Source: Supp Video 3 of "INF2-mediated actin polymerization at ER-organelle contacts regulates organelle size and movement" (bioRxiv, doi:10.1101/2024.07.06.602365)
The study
The authors use live Airyscan confocal imaging of cultured human U2OS cells to ask whether actin associated with the endoplasmic reticulum (ER) is involved in the shape, division and movement of mitochondria, endosomes and lysosomes.

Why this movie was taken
It is the mitochondrial example, in transfected cells with no drug treatment described. MitoTracker Deep Red labels mitochondria (magenta); DRP1-mCherry labels a mitochondrial division protein (blue); AC-ER GFP is an actin nanobody targeted to the ER membrane (yellow); BFP-KDEL is a general ER marker (cyan). AC-ER sits on the whole ER, so the ER marker is there for comparison. Top row, left to right: mitochondria, DRP1, AC-ER and ER in greyscale, then the merge. Bottom row: mitochondria + ER, mitochondria + AC-ER, mitochondria + DRP1, AC-ER + ER, then the clock. White arrowheads mark the site the authors want watched. The printed clock runs from 0 to 143.28 s. Scale bar 1 µm.

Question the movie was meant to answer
What happens to the mitochondrion at the marked site over time, and how are DRP1, AC-ER and general ER signals distributed there?

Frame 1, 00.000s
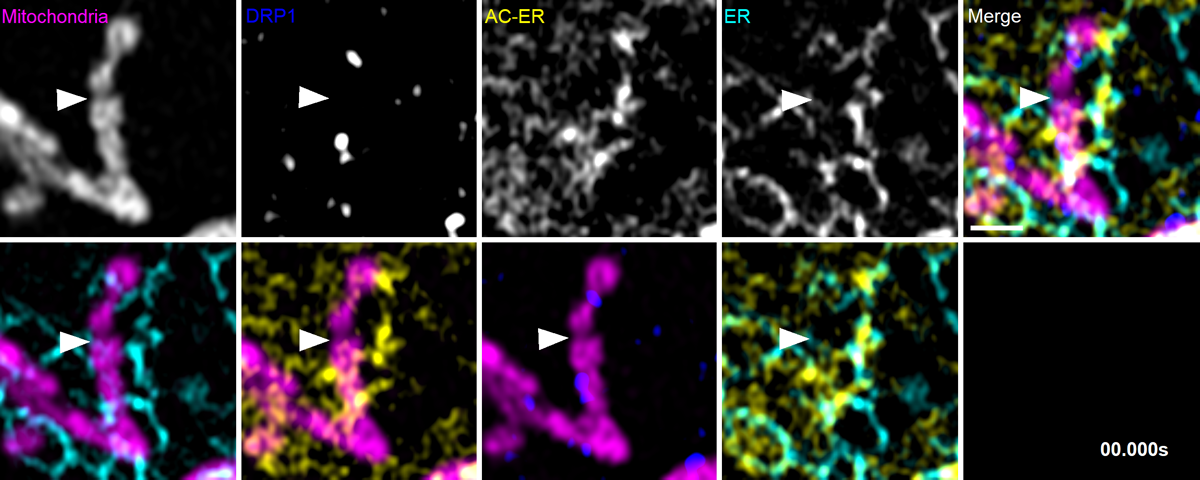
Mitochondria in this U2OS cell form tubules threaded through the ER network. From other work, division often begins where an ER tubule crosses a mitochondrion: actin polymerised there, partly by the ER-anchored formin INF2, is thought to help pre-constrict the tubule and promote recruitment of DRP1. This dynamin-family GTPase assembles around the outer membrane and tightens as it hydrolyses GTP. DRP1 also forms many puncta that never lead to division, so a spot alone does not mark a cut. The AC-ER nanobody is tethered to the ER membrane and binds actin, so it should concentrate where ER lies against actin. Only AC-ER enrichment beyond what BFP-KDEL shows would suggest local actin rather than simply more ER.

At the start the mitochondrion is still continuous: a slender arm rises from a junction with a thicker tubule and ends in a rounded tip. The arm is uneven in width, with a shallow, dimmer waist at the marked site. No distinct DRP1 punctum sits there, although DRP1 spots occupy the arm nearer the tip and nearer the base. ER tubules run beside the arm, and AC-ER is brightest in patches along that neighbouring ER and toward the base, not at the waist. The site may be mildly constricted, but division machinery is not evidently assembled there yet.

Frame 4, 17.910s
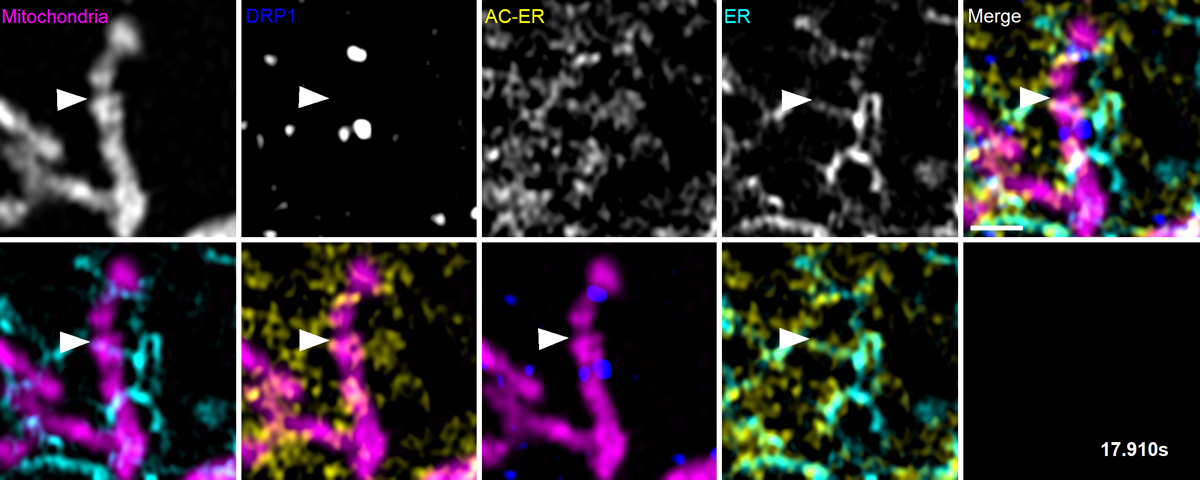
The mitochondrial arm remains continuous at the marked site, with no clear deepening of its waist, while the ER beside it remodels. A fine ER branch now runs from the neighbouring tubule across the arm close to the site, more clearly than at the start, giving the ER a possible contact there. AC-ER along this branch is modest and matches the ER marker, so local actin enrichment is not evident.

The AC-ER patches on the adjacent ER were short-lived: the one toward the base is strong at about 6 s and gone by 12 s, and the one near the tip fades by 18 s. ER tubules persist where they were, so the loss probably reflects actin turnover or release rather than ER withdrawal.

DRP1 still leaves the site itself empty. Its tip-side punctum persists, and the more basal DRP1 now forms two spots slightly nearer the site, through movement or reassembly. Neither has produced a visible cut.

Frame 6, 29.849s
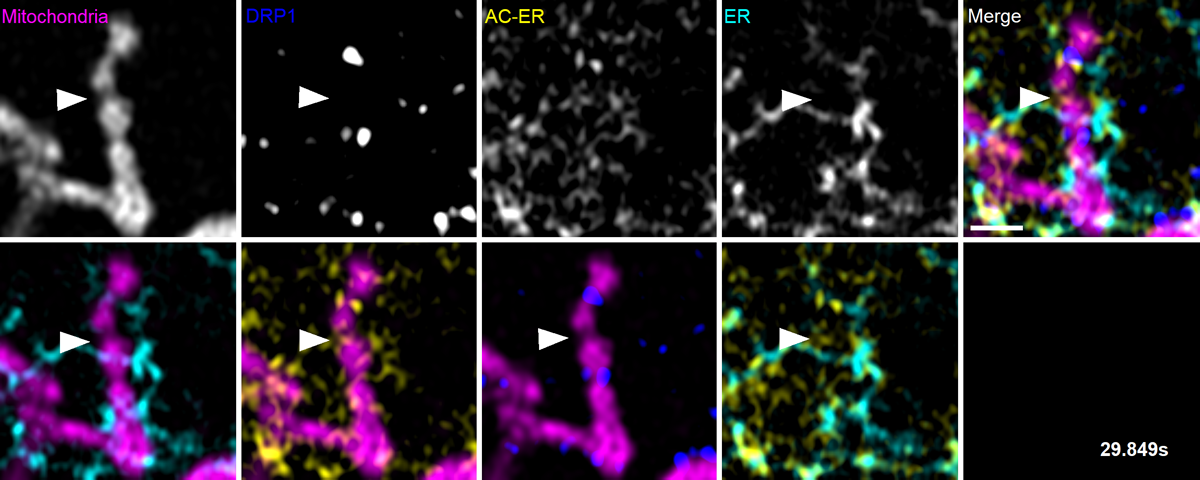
The mitochondrial arm is becoming beaded but stays continuous. A rounded swelling now stands out just basal to the marked site, with a narrower, dimmer neck at the site itself. This suggests mild constriction, although the neck keeps about half the flanking MitoTracker signal, much as at the start, and a passing shape fluctuation could look the same.

The crossing ER branch has persisted for about 12 s and now links ER on both sides of the arm. It passes over the swelling, roughly 0.4 µm basal to the narrowest point, so sustained contact with the arm is likely but the ER does not obviously encircle the neck. The ER beside the arm meanwhile remodels quickly, its loop rounding up by 24 s and then opening into a branched junction.

DRP1 is still absent from the neck. Its tip-side punctum persists, while the smaller basal spot is lost and regained beside its stable partner, flanking a second narrowing. AC-ER remains weak at the site. Two small AC-ER spots appear near the tip-side DRP1, where ER signal is faint, possibly local actin, but they are seen in only one frame.

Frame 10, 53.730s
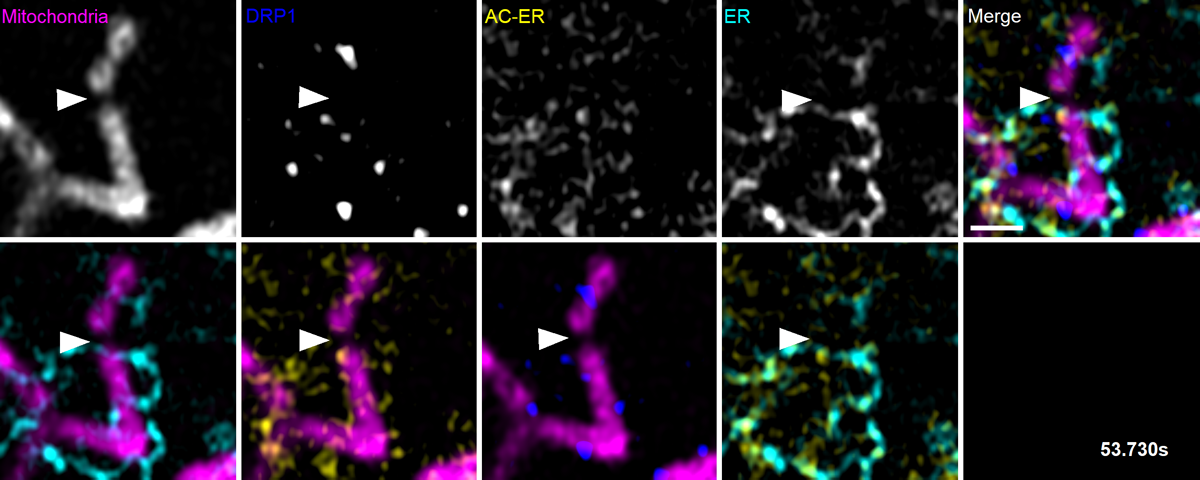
The mitochondrial arm is now strongly constricted at the marked site, but has not clearly divided. The neck dims sharply at 36 s, partly recovers by 42 s and is faintest at 54 s, so constriction comes in bouts. About a fifth of the flanking MitoTracker signal still spans it, which fits a thin matrix bridge. ER and AC-ER signals also fall over this interval, so a slight focus drift may exaggerate the gap, although the flanking mitochondrion stays bright.

The crossing ER branch holds its place over the end of the basal piece, about 0.3 µm from the narrowest point. Some 24 s of further overlap while the neck thins keeps ER-marked constriction plausible, though the branch sits beside the neck rather than on it. A small AC-ER spot now lies at this crossing, possibly local actin, but ER is there too and AC-ER is almost absent from the neck itself. A much brighter patch near the base at 42 s is gone by 48 s.

No large DRP1 punctum accompanies this narrowing; only small, inconsistent spots appear nearby. A brief assembly could be missed at 6 s intervals. Meanwhile, the stronger basal DRP1 leaves the second narrowing, which smooths out without dividing.

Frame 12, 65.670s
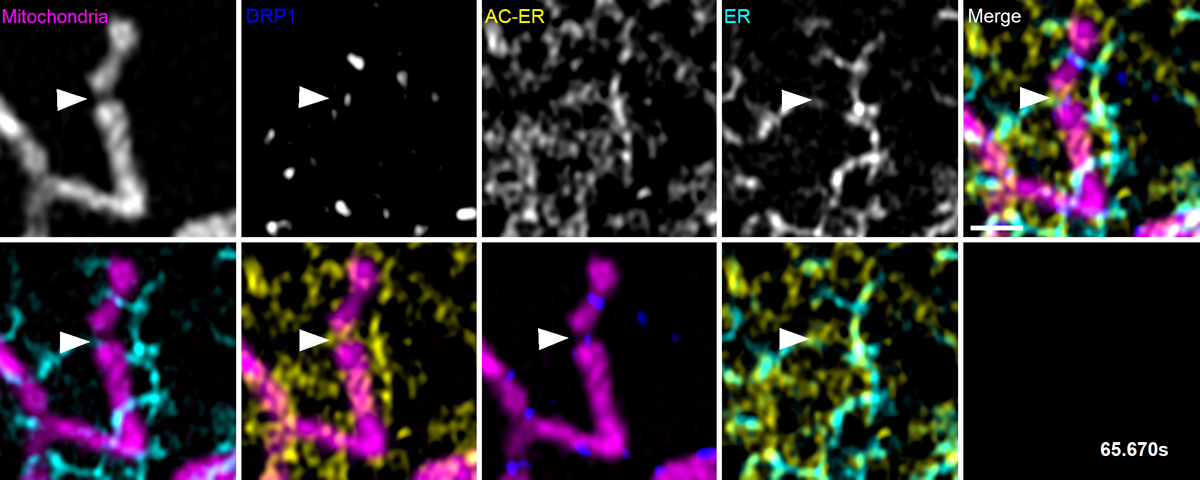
The mitochondrial arm has probably not divided: by 60 s the tip piece and basal arm are joined by a thin dim line, and at 66 s a notch with faint signal still spans the marked site. An unresolved membrane bridge, or two cut ends lying together, would both fit, but the neck is refilling rather than opening.

DRP1 now reaches the neck. A distinct punctum appears there at 60 s, after the constriction formed, then shrinks to a small spot by 66 s. This order fits DRP1 acting on an already narrowed tubule, though not every mature DRP1 oligomer leads to division (PMC4755738). The tip-side DRP1 stays put at its own narrowing.

AC-ER rises at the neck alongside DRP1, from almost nothing at 54 s to brighter than nearly nine-tenths of the field at 66 s, while ER there stays faint. AC-ER has recovered across the whole field too, but only to its starting level, when the neck was nearly empty. This favours local actin, although ER too dim to register could contribute and the AC-ER on neighbouring ER is brighter. The crossing ER branch is no longer clearly continuous over the arm, as ER reorganises alongside.

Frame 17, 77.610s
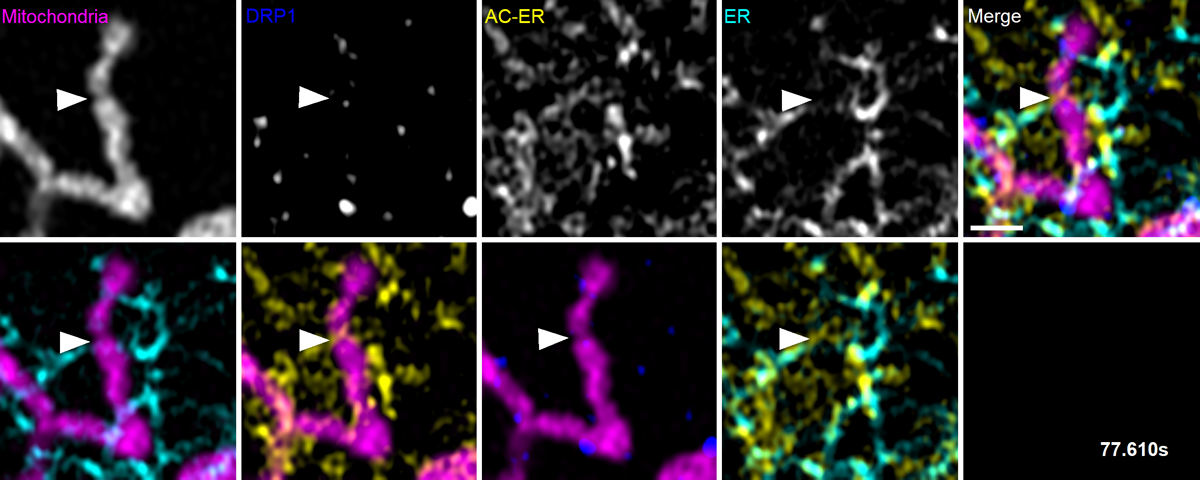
The mitochondrial neck at the marked site partly relaxes instead of separating. The notch of 66 s fills with MitoTracker signal by 72 s, and at 78 s the arm is again a continuous, beaded tubule with a shallow waist. This favours an intact matrix bridge through the earlier narrowing, although cut ends abutting or re-fusing would look similar.

DRP1 brightens again at the neck at 72 s, then shrinks to a faint spot just basal to it by 78 s. It has been detectable at or beside the neck in every frame since 60 s, so this looks like one fluctuating assembly, growing and shedding, rather than separate visits. No cut has yet followed. DRP1 at the tip-side narrowing also fades, with no division there.

AC-ER enrichment at the neck is strongest at 72 s and still present at 78 s, lasting at least 12 s where ER is faint and overlapping DRP1. That persistence makes local actin more plausible than a chance speckle, but brighter patches lie on the neighbouring ER, so the neck is not unique. The ER beside the arm curls into a loop, while a branch on the opposite side still reaches toward the neck.

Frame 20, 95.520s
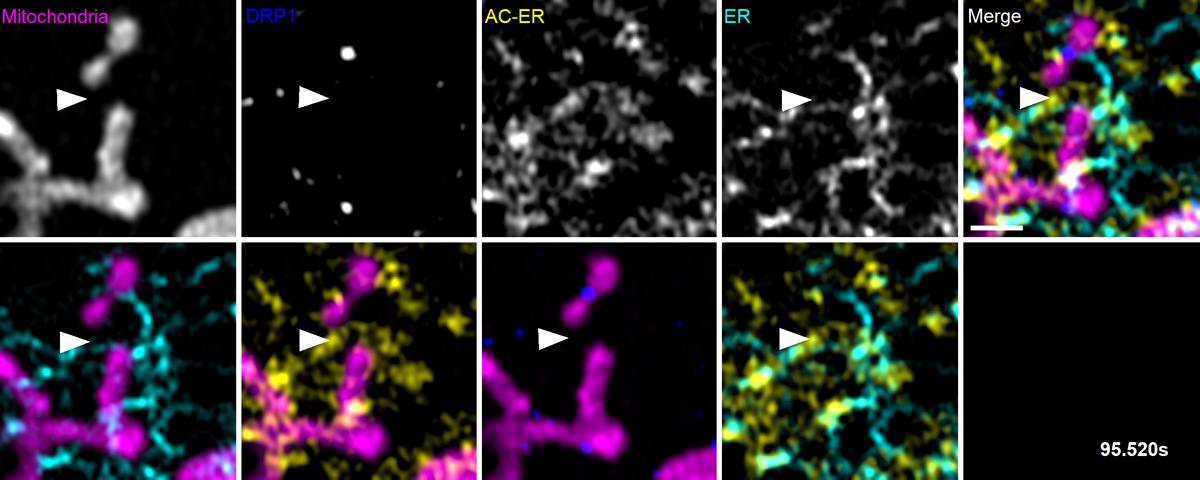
The mitochondrion has now very probably divided at the marked site. The arm is continuous at 78 s but split by a clear gap at 84 s, so the cut falls within one 6 s interval. Unlike the earlier narrowing, this gap holds no MitoTracker signal and widens, from about 0.4 to 0.55 µm by 96 s, as both ends draw back slightly. That behaviour favours full scission, with relaxation of the freed ends or pulling by motors probably separating them.

DRP1 is not enriched in the gap at 84 s. Its assembly at the neck from 60 to 78 s may therefore have primed the cut, with a brief final step missed between frames. A small DRP1 spot sits on the new basal end at 90 s and is gone by 96 s; in other work DRP1 can remain on one or both new ends (PMC4755738). At the tip-side narrowing DRP1 brightens, fades and brightens again, and this neck is thinnest around 90 to 96 s, but the two beads remain joined.

ER tubules bunch beside the new basal end. A modest AC-ER strand persists in the gap where ER is faint, consistent with local actin, but similar AC-ER patches occur elsewhere.

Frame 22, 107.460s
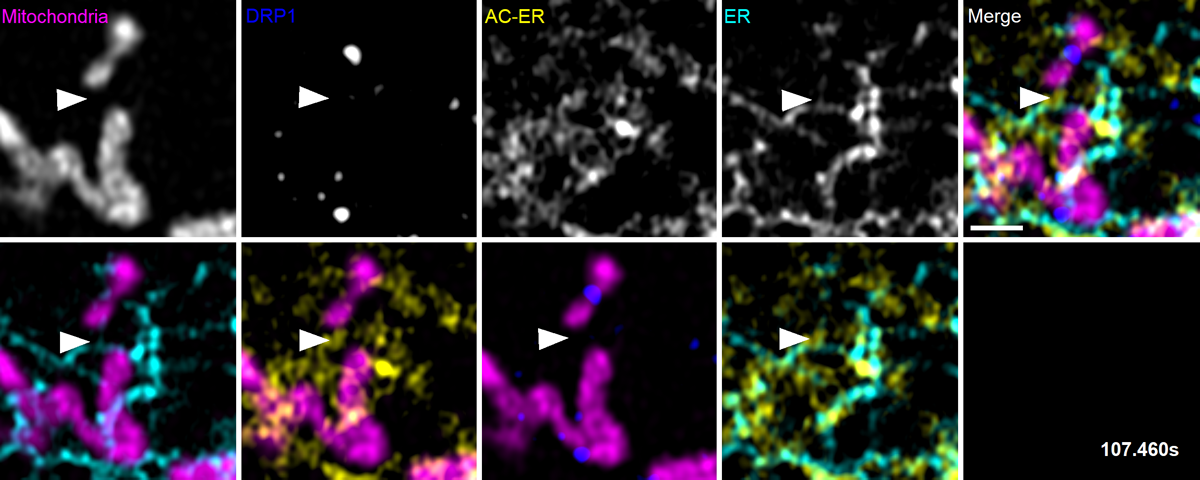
The division at the marked site holds. The basal arm and tip piece stay about half a micrometre apart through 107 s, with no MitoTracker bridge and no re-fusion. Meanwhile the neighbouring limb of the basal network buckles toward the arm between 101 and 107 s, forming a V with it. The cut ends hardly move as this happens, so the bending is not a simple springing-back of the freed end; the lasting empty gap is the better evidence of full scission.

DRP1 reappears as a compact punctum on the new basal end at 101 s and is gone by 107 s. Since this end carried a small spot at 90 s and looked bare at 96 s, repeated rebinding, or a remnant moving in and out of focus, fits better than a fixed residue. The large tip-side punctum persists at its narrowing, still without a cut.

ER stays close to the basal end, with a thin branch again reaching it by 107 s. The AC-ER strand in the gap fades, while a bright AC-ER patch flares on ER beside the basal end. It outshines the ER marker, so local actin is plausible, but it is seen so far in one frame and only after division.

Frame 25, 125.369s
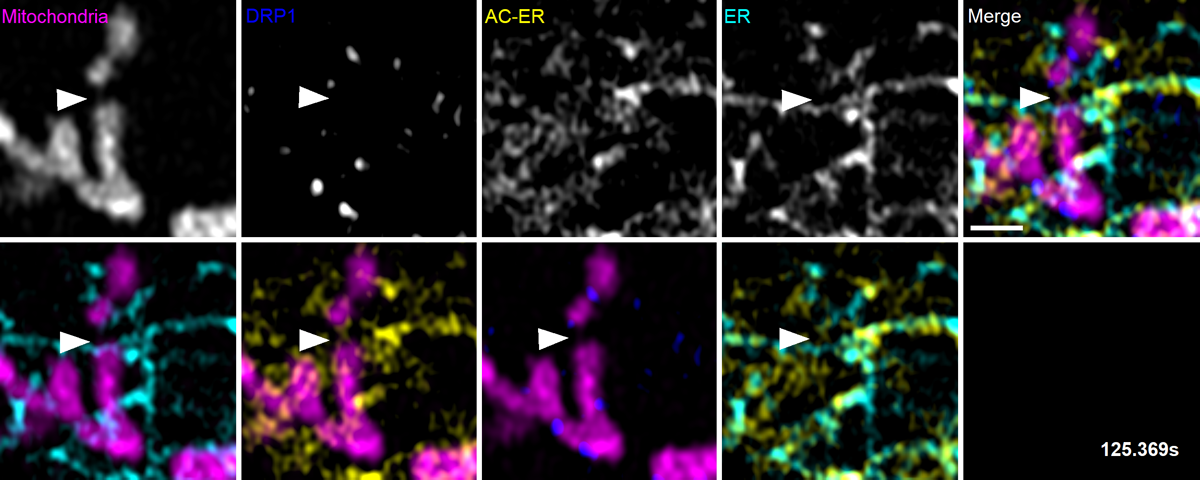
The division at the marked site still holds. The gap stays open at close to 0.6 µm through 119 s, and the two ends then approach to about 0.4 µm at 125 s. No clear MitoTracker bridge forms, so proximity has not brought re-fusion. Meanwhile the basal network's V folds tighter, its two limbs becoming nearly parallel.

DRP1 returns as a small spot on the basal end at 113 s and is gone by 119 s, which fits transient rebinding. The large tip-side punctum persists to 119 s, then shrinks by 125 s as its narrowing looks thinner and dimmer. A second division there is possible, but this site has narrowed and recovered before.

An ER tubule again spans the basal end by 119 s, so ER contact outlasts the cut. The AC-ER patch beside this end remains at 113 s, then disperses, so it lasted at least 6 s. By 125 s AC-ER instead brightens along an ER tubule leading away from the mitochondrion, possibly on local actin, while the gap itself shows little enrichment.

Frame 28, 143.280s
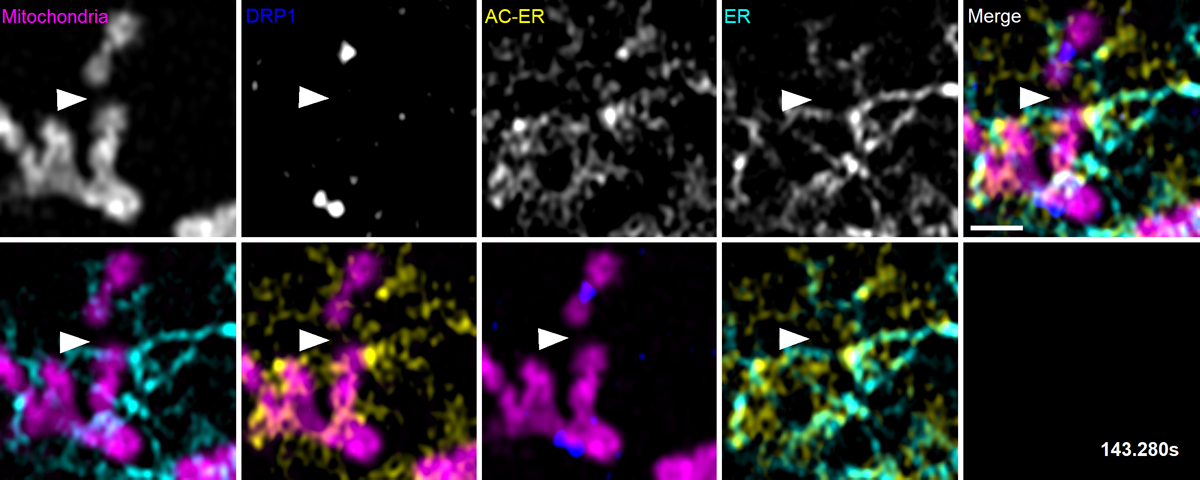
The division at the marked site holds to the end of the movie, nearly a minute after the cut: the two ends remain about half a micrometre apart, with no clear MitoTracker bridge.

DRP1 is absent from the gap and instead fluctuates at the tip-side narrowing, strengthening by 131 s, dimming at 137 s and forming a large punctum at 143 s. The beads stay joined, so the second division I raised has not occurred. DRP1 at the base also brightens without a cut, consistent with assembly alone being insufficient.

AC-ER lights most of the ER tubule leading away from the new basal end at 131 s, then shrinks toward the ER junction beside that end by 143 s. The tubule itself persists and gains a side branch, so AC-ER changes independently of ER, probably through actin turnover. At the cut, nearby ER, DRP1 assembly and a local AC-ER rise from about 60 to 78 s all preceded separation. That order supports a part for ER-linked actin, but brighter AC-ER flares on ER far from any cut, so its causal role is not shown.

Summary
Mitochondria divide when a narrowed tubule is cut by the GTPase DRP1; in other work, ER contact and ER-linked actin help prepare the site (PMC4574297). Here, a mitochondrial arm starts continuous, with a shallow waist at the marked site. A fine ER branch clearly crosses close by from about 18 s. Constriction is not a steady process: the neck dims at 36 s, partly recovers, falls to about a fifth of the flanking MitoTracker signal at 54 s, refills from 60 s, and is a shallow waist again at 78 s. DRP1 is at or beside the neck in every frame from 60 to 78 s, brightest at 60 and 72 s. AC-ER rises there over the same period, although ER at the neck is faint. The arm splits between 78 and 84 s, and the gap reaches about 0.55 µm by 96 s. The basal network then folds while the cut ends shift only slightly, and they stay separate to 143 s. ER remains near the new basal end, where DRP1 comes and goes. AC-ER patches also flare and fade on neighbouring ER, probably reporting actin turnover.

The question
The movie answers this partly. The fate of the mitochondrion is clear: it is continuous at 78 s, split at 84 s, and still divided at 107 and 143 s. DRP1 is absent from the site at the start, assembles there from 60 s with peaks at about 60 and 72 s, leaves a faint spot at 78 s, and is not enriched in the gap at 84 s; final assembly could fall between frames. ER crosses the arm about 0.2–0.5 µm basal to the neck from about 18 to 54 s, then reorganises but stays nearby. AC-ER at the neck is almost nil at 0 and 54 s and brighter than roughly nine-tenths of the field at 66–78 s, where ER is faint. That is a local rise before division, beyond what the ER marker shows. Brighter AC-ER patches on neighbouring ER, and the chance of ER too dim to register, keep local actin probable rather than proven. One unperturbed event cannot show that ER or actin caused division.

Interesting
1. The neck narrows strongly at 54 s, then recovers before the final cut. Constriction may be reversible until DRP1 completes scission. I am moderately confident; focus drift or cut and re-fusion could mimic it. Faster volumetric imaging with photoactivatable matrix GFP would test continuity.

2. DRP1 repeatedly forms large puncta at the tip-side narrowing, including at 30, 107 and 143 s, without a cut there. Mature DRP1 assemblies that do not divide are known from other work (PMC4755738). Scission may need another input, such as ER contact, actin or GTP hydrolysis. The observation is strong, the cause unknown. Comparing many productive and unproductive puncta, with INF2 depletion and GTPase-deficient DRP1, would help.

3. The basal network folds into a V about 20 s after the cut, while the cut ends hardly move. Division may have released tension, but the delay fits motors or moving ER pulling it at least as well. My confidence is low from one event. Laser-cutting undivided arms, with and without microtubule depolymerisation, would separate recoil from transport.

